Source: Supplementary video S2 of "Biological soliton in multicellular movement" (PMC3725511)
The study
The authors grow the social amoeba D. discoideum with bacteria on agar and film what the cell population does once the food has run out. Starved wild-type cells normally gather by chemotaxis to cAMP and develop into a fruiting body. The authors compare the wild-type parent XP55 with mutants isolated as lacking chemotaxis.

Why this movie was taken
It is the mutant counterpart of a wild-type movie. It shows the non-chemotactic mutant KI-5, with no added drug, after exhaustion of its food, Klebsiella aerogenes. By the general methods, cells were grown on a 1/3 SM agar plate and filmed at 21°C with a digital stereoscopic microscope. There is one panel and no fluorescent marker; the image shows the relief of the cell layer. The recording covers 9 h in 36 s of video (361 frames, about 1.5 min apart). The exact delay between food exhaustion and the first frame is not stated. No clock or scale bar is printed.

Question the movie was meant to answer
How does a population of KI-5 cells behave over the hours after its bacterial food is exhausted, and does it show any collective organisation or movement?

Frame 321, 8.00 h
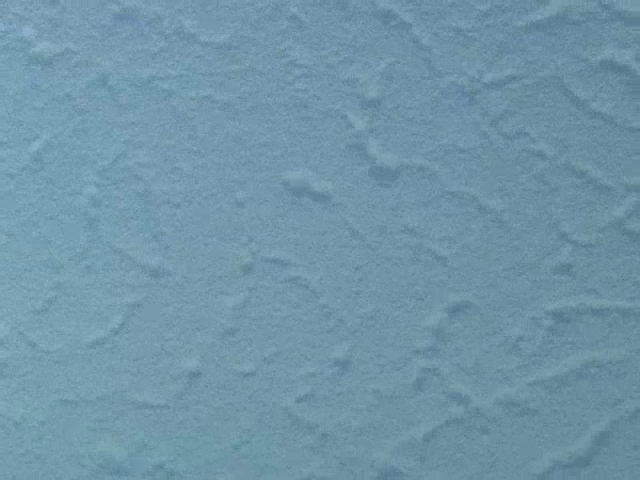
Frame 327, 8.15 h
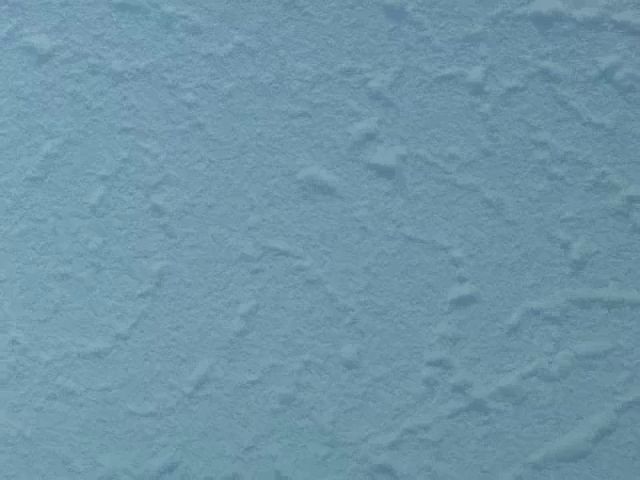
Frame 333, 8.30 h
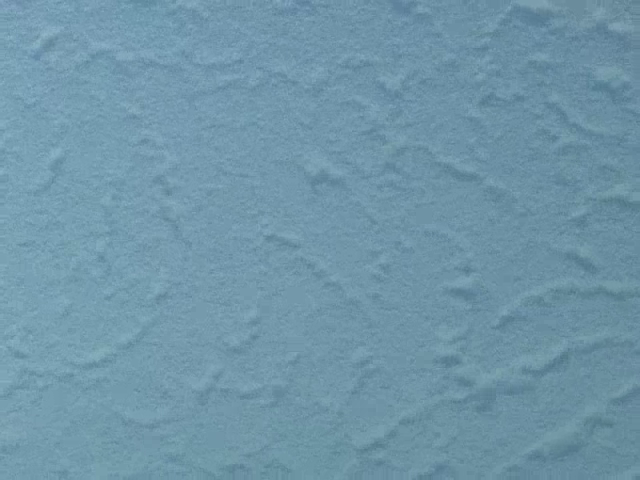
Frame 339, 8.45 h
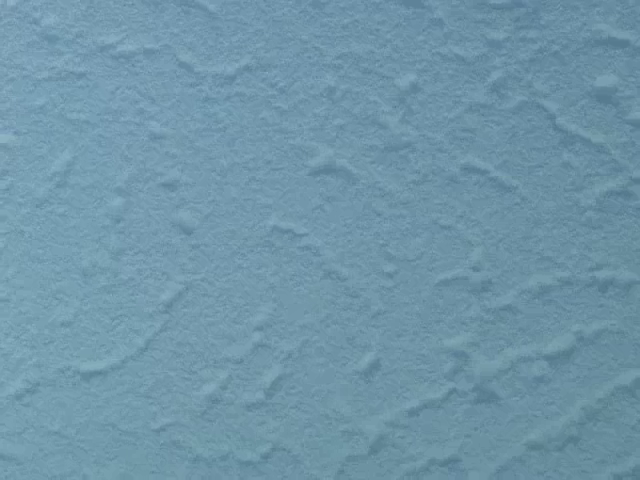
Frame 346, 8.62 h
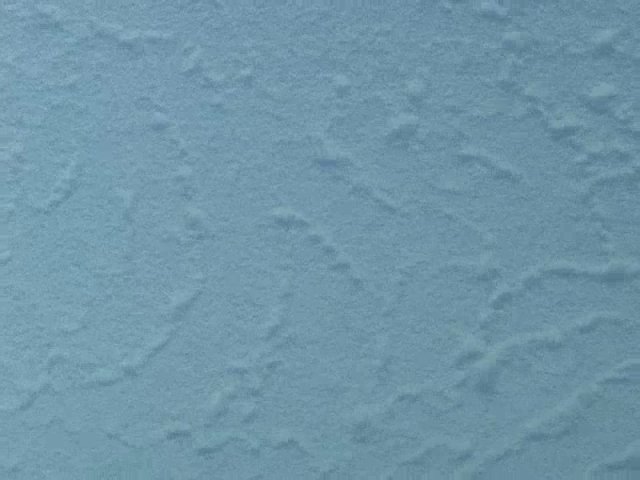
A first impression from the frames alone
A small clump appears to cross a much larger front without being absorbed or stopping it. Seen: the lump left after the arch was crossed meets the long front at about 8.15-8.20 h and is lost in it; the front keeps its pace, and a lump lies behind the entry point by 8.40-8.45 h. Inference: passage does not need partners of equal size, so a small group's heading survives inside a front holding far more cells. Simple local averaging of direction would predict capture by the larger group. The later lump could instead be cells shed by the front.

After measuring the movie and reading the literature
Small lump crossing a front: not shown
Small mounds of amoebae lie ahead of a long moving ridge and others lie behind it later, but in neither of the two places that fit the description (0 of 2) could one mound be followed through the ridge.

The test that would settle this, labelling the lump's cells, cannot be run here. The next best, a straight path through the ridge, does not discriminate. I therefore conclude that passage is not shown, not that it is impossible.

Starved KI-5 amoebae gather into moving ridges. The first reader saw a small mound meet a long ridge at about 8.15 h and another mound behind it by about 8.40 h, and inferred that a small group's heading survives inside a larger one. Two places fit; continuous passage was followed in 0 of 2.

At the left-centre place the mound never meets the ridge when claimed. Tracked frame by frame, it stays 17-25 px ahead until 8.43 h, and hand-linked shadows put another mound behind the ridge long before. At the right-hand place a mound does enter the ridge and disappears by frames 330-331, and another stands behind from frame 337. Tracked backwards, that later mound joins the ridge about 25 px left of the entry.

One result went the other way. An automatic search for straight crossing lines ranked the left-centre place first of 403 anchors and a right-hand path at the 98th percentile. I then displaced the later images sideways; displacements of +12 to +60 px scored as high or higher at the left-centre place. Mounds are so plentiful there that some line always fits. This control was not run on the right. The search itself is sensitive: it ranked 11 of 14 weak and 28 of 28 stronger injected mounds above the 95th percentile.

Several mounds lie behind the ridge in 7 of 7 sampled frames. The video refreshes every 12 frames, and both key appearances on the right fall on refresh frames. The ridge keeps moving but acquires a small local step.

What is seen is an X-shaped meeting of a lumpy secondary ridge with the long ridge, with mounds on both sides. That they are shed or exchanged is inference. The source paper already reports ridges passing through each other, constant speed despite size, loss of cells at the rear, and cells leaving a collision in either direction regardless of origin. The last point weakens the heading-memory idea. Among four other movies, an isolated mound crossing was seen in none; ridge crossing was clear in one and compatible in another. A later study of these cells repeats apparent passage and width-independent speed. Whether a cluster much smaller than a ridge can cross it remains untested.

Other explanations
1. A small lump, or a piece of the secondary ridge, does pass with its direction kept (about 15%). For: high line scores for A and near B. Against: displaced control at A equally high, tracked bump A still ahead at 338, rear lump B traced to the crest 25 px away. Untested: cell identity.
2. Absorption of lump B, with an independent lump shed later; part of the best explanation and the likeliest account of B. For: streak and double line behind the front before 337. Against: the source of the shed lump was not identified.
3. Compression timing creates the apparent vanish-and-reappear (about 10%). For: changes at refresh frames 325 and 337. Against: lumps persist over many frames.
4. The first reader meant another object (about 5%).

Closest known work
Nearest: PMC3725511 (opened, full text), the source paper: same strain and movie, SLS collision survival, size variability with constant speed, cells keeping or reversing direction. Differs: collisions of extended SLSs; no small-lump case. PMC7213982 (opened, passages): KI bands 'appear to pass through each other, retaining their shapes', speed independent of band width; no small-lump test in the passages read. PMC13710842 (opened, passages): KI cells form clusters with repeated fusion and fission; cell-scale clusters and spirals, not a lump against a front. What is left as new: nothing shown; only the untested question whether a cluster much smaller than a front can cross it.

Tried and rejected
Montages and slanted kymographs (streaks seen, identity ambiguous); hand-linked blobs and extrapolation (miss by 20-45 px in A); crest tracing (no arrest, local step); automatic line search with injected lumps (initially favoured passage at A; withdrawn because displaced images score as high); forward and backward peak tracking (no continuous passage in 2 of 2). S4 kymographs resolve a front-front X. Earlier statement that 3 of 4 movies show front crossing is narrowed to 1 clear and 1 compatible; earlier statement that small-lump sensitivity was unproven is replaced by the injection test.

